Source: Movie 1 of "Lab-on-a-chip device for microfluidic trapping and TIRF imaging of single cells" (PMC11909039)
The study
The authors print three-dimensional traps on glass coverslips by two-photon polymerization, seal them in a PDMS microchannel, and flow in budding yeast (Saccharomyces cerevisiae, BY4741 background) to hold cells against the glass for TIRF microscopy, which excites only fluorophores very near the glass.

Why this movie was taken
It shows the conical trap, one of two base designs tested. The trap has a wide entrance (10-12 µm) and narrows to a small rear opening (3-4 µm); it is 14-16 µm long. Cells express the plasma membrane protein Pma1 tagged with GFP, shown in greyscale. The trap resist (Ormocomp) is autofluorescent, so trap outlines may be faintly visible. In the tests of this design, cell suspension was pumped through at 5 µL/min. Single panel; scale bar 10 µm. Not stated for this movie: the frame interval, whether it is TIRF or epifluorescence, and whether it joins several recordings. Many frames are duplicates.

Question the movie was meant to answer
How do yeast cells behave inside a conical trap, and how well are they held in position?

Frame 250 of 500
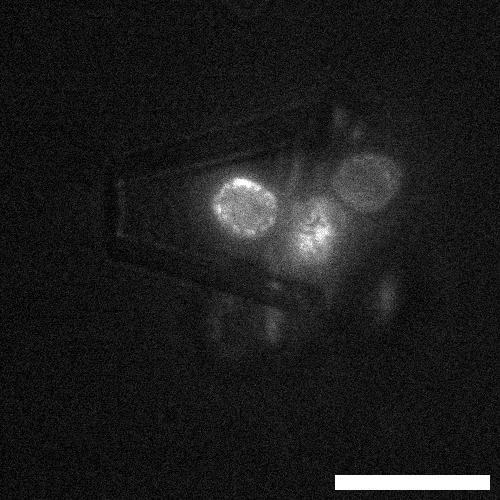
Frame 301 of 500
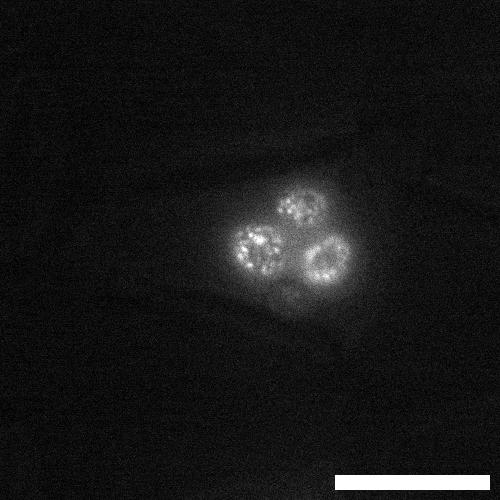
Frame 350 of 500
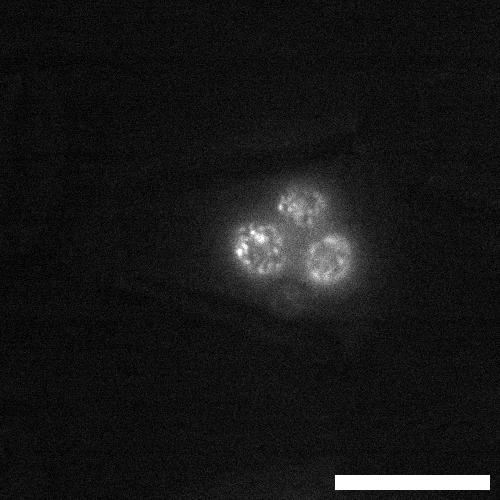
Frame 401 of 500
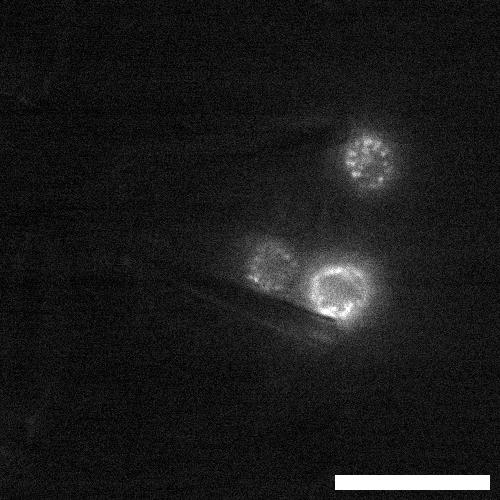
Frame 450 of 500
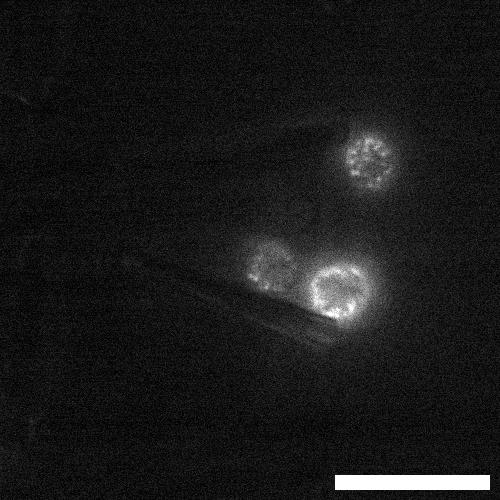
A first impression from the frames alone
A second cell cycles through its poses about every 10 frames although it touches the wall and probably a neighbour. Seen: the outline passes through clean rings, speckled rings and offset arcs (401, 424, 437). It comes close to its starting pose at 411 and 450, consistent with about five cycles. Marks on the rim tend to travel in one sense. The innermost cell and the lip cell keep their dots. Inference: the same kind of shear-driven rolling occurs in a separate loading, again for a mouth cell, so the entrance may generally rotate cells. This could be used as a passive cell rotator for viewing the whole surface. The axis may differ from that of the earlier roller, since rim marks travel round here while the cap alternates there.

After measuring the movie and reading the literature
One yeast cell spins at trap mouth
One slightly oval yeast cell caught at the mouth of a cone-shaped microtrap turns in one direction about once every ten movie frames, and the cell beside it shifts slightly twice per turn, but most other cells at trap mouths do not turn.

What could not be tested comes first: no pump-off run, flow-rate series, flow simulation, frame interval or fitted three-dimensional axis exists for this clip. The motion is measured; its cause is inferred.

The bright cell wedged at the lower lip of the cone in frames 401-450 returns to the same pose about every ten frames. Its images correlate at 0.65 after ten frames and 0.58 after twenty, against at most 0.27 when frames are shuffled. The clip is not looped, because background noise never repeats; frames 451-500 are only a frozen hold.

The rim pattern advances one way: 41 of 49 steps are clockwise, and the best-matching turn grows with lag through 180 degrees and closes at a full circle. Simulated rocking falls back after half a cycle. The slightly oval cell moves up and down twice per turn. Some measurements pull the other way. Marks on the central cap show no consistent step direction (24 of 49), and in-plane matching is weak (0.2, against 0.98 for a synthetic rotor). A groove in the rim favours phases 6-7 but overlaps in one cycle of five. I read these as an oblique axis, which I did not fit.

The cell at the upper lip shows no rhythm. The inner cell keeps its dots but shifts by a few hundredths of a micrometre every half turn. Light spilling from the roller was simulated and gives about an eighth of that shift. A push by the oval cell, directly or through fluid, is the likely reason. It appears in one of two segments with a roller; neither neighbour in segment 4 shows it clearly.

The wider claim fails. Two of nine mouth or lip cells repeat their pose, and direction is shown for one. No wedge-trap cell in Movie 2 does so. The entrance sometimes spins a cell; it is not shown to be a general rotator.

The source paper already says that cells in this movie rotate because flow remains in filled traps. Its Fig. 3k plots only lateral speed, and the supplement adds only the word rotation. Yeast near channel walls are known to rotate in shear (PMC5017491), and trapped yeast turn until the bud faces downstream (PMC8973578). What is left is small: one cell turning in place with a measured period, and one neighbour disturbed at half that period. It is a mechanical detail of this trap, not cell biology.

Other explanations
1. Looped recording: excluded by non-repeating noise, <1%.
2. Rocking: disfavoured; rocking gives about equal forward and backward steps, observed 41 against 7, and simulated rocking falls back after lag 5. Thresholded outline angle cannot decide, since one of five steps is ambiguous (+67 or -113 degrees). About 6%.
3. Pump pulsation or stage vibration: lip cell shows no such period but may be stuck to glass, so pulsation acting only on loose cells, including the inner cell's rhythm, is not excluded. As sole driver about 6%.
4. Brownian turning: five coherent one-way turns; <1%.
5. Aliased faster or reversed rotation: unlikely if exposure fills the frame, but exposure is unknown. Rim spots are broader than in the static cell (5.4 against 2.8 px of arc), so some blur exists. About 7%.
6. Reader's wider claim that the entrance generally rotates cells: not supported, 7 of 9 not periodic. Reader's 'different axis from the earlier roller': not testable, the segment 4 lag trend is too weak.

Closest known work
PMC5017491 (opened), nearest: S. cerevisiae near a channel wall rotate because flow differs on their two sides, at a rate depending on orientation. Same: yeast, passive hydrodynamic rotation by a wall, aimed at seeing more of the surface. Differs: cells travel along the channel; here one stays at a trap mouth for five turns. Left as new: in-place repeated turns with a measured period, and one neighbour's shift at half that period.
PMC8973578 (opened): yeast in leaky-bowl traps rotate under flow until the bud points downstream. Differs: reorientation to a stable pose, not sustained turning.
PMC10968096 and PMC6190350 (search entries only): electrically driven rotation.
PMC11909039 (source, opened): names rotation in this movie.

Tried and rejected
Looping: rejected. Net turns from outline angle: half-turn ambiguity, not used. Three-dimensional axis: not fitted. Wall tracking: too noisy as a fixed reference (sd 0.87 px in x), so the lip cell was used. Halo spill as cause of the inner cell's shift: rejected. Coupling in segment 4: not found; at periods 15 and 7.5 the explained variance is 0.01-0.10 with null 95% 0.11-0.13, except inner x at 7.5 (0.14, null 0.13 taken from y shuffles), on 0.09 px of motion, not counted. Segment 4 roller direction: weak (0.07-0.14). Several cells called non-periodic slightly exceed their shuffle thresholds (0.03-0.09 against 0.02-0.06, all at lags 20-25; s1 inner 0.26 against 0.24 and s4 inner 0.13 against 0.11, at lag 25); these sit at the longest lags, where slow drift remains, and were not read as cycles. Eight literature searches found no sustained turning of a yeast cell at a passive trap mouth; weak evidence of absence.

